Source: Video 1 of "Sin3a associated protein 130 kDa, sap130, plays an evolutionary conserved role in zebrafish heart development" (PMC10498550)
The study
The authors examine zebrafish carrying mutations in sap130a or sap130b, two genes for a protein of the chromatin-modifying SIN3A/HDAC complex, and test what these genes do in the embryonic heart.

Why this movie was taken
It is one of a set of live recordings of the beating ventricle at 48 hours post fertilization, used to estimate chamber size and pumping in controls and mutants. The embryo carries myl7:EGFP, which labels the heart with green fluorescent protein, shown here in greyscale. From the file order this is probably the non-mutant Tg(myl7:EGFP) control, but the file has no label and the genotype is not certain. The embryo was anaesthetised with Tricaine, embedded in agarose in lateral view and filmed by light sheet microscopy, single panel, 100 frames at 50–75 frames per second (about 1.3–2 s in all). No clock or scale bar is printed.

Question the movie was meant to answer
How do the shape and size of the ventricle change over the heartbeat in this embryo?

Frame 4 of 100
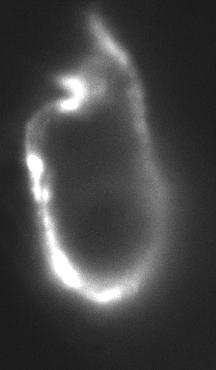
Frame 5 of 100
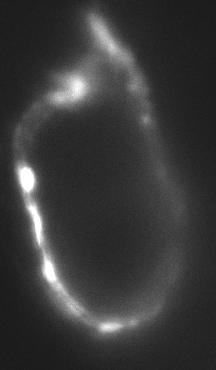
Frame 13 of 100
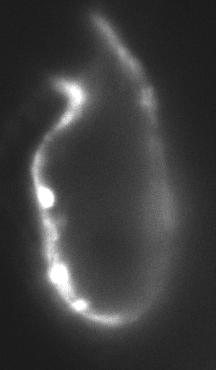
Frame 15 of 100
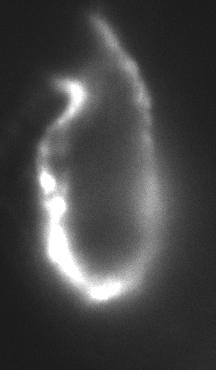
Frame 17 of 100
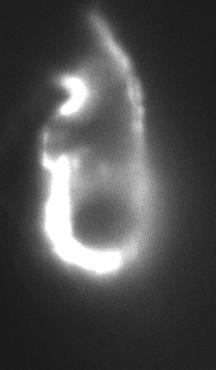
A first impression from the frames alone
End-systolic shelf and haze at one level, as if a muscular waist divides the ventricle. Seen: at each end-systole (2, 17, 32, 47) the thick band ends toward the base in a blunt step overlapping the inner side of the landmark cell. Mid-chamber haze begins near the same level, leaving a dark apical pocket and a darker cavity toward the base. Both disappear as the chamber opens (19, 34, 48-49). Inference: step and haze may be parts of one infolding or circumferential constriction rather than two unrelated section effects. It could trap blood at the apex or stiffen the contracted chamber. Established knowledge: trabecular ridges usually appear later than 48 hours, so a transient systolic fold would be more likely than a trabecula.

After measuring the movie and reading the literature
Shelf crosses fish ventricle as it starts relaxing
In all 29 beats timed in five filmed zebrafish hearts, a band of heart-muscle signal crosses the middle of the ventricle for a few frames at or just after maximum squeeze; it probably belongs to one wall bulging or sliding into the imaging plane, though a single plane cannot prove that or rule out a complete muscular ring.

What one plane cannot tell comes first: no z-stack, atrial label or blood label exists here, so whether the shelf is a fold, a shifted wall or a ring remains untested.

What is seen is firm. In 7 of 7 beats of the main movie a bright bar crosses the ventricle at 140-189 grey levels between two cavities at about 80; in mid-filling all three places are near 42. The lumen is not saturated and no frames repeat. A compact spot returns with it, though the bar's edges are soft, so part of it is out of focus. The other four hearts also show it, so it is not special to one movie.

The first reader placed it at end-systole and suspected a waist. Timing shifts that. Interpolated between frames, the bar peaks after maximal contraction in 29 of 29 beats; in whole frames it is later in 25 and simultaneous in 4. At the same chamber length it is stronger in relaxation than contraction in all 29, about three to seven times in the main movie, though one Video5 beat is almost equal. In Video4 and Video5 it already starts during contraction, so contraction may contribute.

Shape gives a partial answer. The main heart has no waist in its outer contour. The right wall forms an inward ledge in 7 of 7 beats of Video2 and 6 of 6 of Video3, but strongly in only 2 of 5 of Video5, and it could not be measured in the main movie or at the peaks of Video4. In Video2 the outer edge stays within 2 pixels while the inner moves 12-17. For the main movie the one-sided reading is therefore an analogy.

The right wall is probably the atrial side, because the paper's whole-heart pictures put the atrium beside the ventricle with a bright junction near mid-height; this is inference. Best explanation, about 65%: that wall folds into, or is carried into, the light sheet as relaxation begins. A complete ring and defocused light keep about 15% each.

The source paper pictures the bar in Fig 5A without comment in the passages read; Fig S5 plots only volumes and derived indices. Its diameter is taken at mid-length, so a late systolic frame could bias the volume; this is inference, not measured. The nearest opened paper reports relaxation beside the atrioventricular canal at 3-5 days. The bar, its lag and the ledge at 48 hours are what is left: a modest new case of known motion.

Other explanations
The 65% divides about equally:
1) Whole-heart shift or rotation in z carries an unchanged AV rim into the sheet (about 33%). For: Video3 outside tissue enters at frames 21-23. Against: in Video2 the outer edge stays within 2 px while the inner edge moves 12-17, though an oblique section could do this.
2) True inward fold or local thickening of that wall (about 32%). For: reversible ledge, outer edge nearly still. Against: same single-plane limit.
Others:
3) Circumferential constriction (about 15%). For: complete bridge and blunt left step in main; prominence already rising before maximal contraction in Video4 and 5. Against: smooth outer width in main; relaxation-weighted; one-sided in Video2.
4) Defocused light from a smooth near or far wall, or scatter (about 15%). For: band edges soft, 23-30 px against 16-19 for the inner apical wall. Against: the pocket ringed by the brightest wall is darker than the band; recurring compact spot; measured ledge in Video2 and 3.
5) Early trabecula (about 4%). Against: gone within a few frames of each beat; trabeculation reported as not evident before 48 hpf.
6) Saturation, display or compression artefact (about 1%).

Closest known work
Nearest: PMC8284633 (opened, passages), light-field plus light-sheet of zebrafish at 3-5 dpf: large displacement toward apex and AV canal, relaxation adjacent to the canal, spreading rotationally toward the atrium. Same: AV-side regional motion in relaxation. What is left as new: at 48 hpf, a mid-chamber shelf with dark apical pocket, its lag after maximal contraction and its one-sided ledge.
PMC3751826 (opened, passages): AV-canal flow model; no trabeculation evident before 48 hpf; no shelf in the passages read.
PMC10283270 (opened, passages): cell tracking at 3-7 dpf; no fold in the passages read.
PMC8070482 (opened, passages): outer and inner curvature lineages, no physical boundary.
PMC5679653 and PMC8558220: abstract openings only.
PMC10498550 (source, opened): pictures the band, does not discuss it.

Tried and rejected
Outer waist: none in main. Scatter from the in-plane wall as sole cause: pocket nearest the brightest wall is darkest. Saturation, repeats: rejected. Shelf as a simple function of chamber size: rejected, 29 of 29 higher in relaxation, with the near-tie and early rise in Video4-5 noted. Haze outside the right wall as a sign of atrial entry: clear in Video3 only, flat in main and Video2, slight in Video4 and 5. Ledge tracing failed in main and at Video4's peaks. Outlined area as a second size measure was unreliable in Video3, where outside tissue joins the mask, and at some filling frames. The sub-frame lag depends on interpolation. Trapped blood and stiffening cannot be tested: no blood label or pressure. Ten literature searches matched titles and abstracts only.

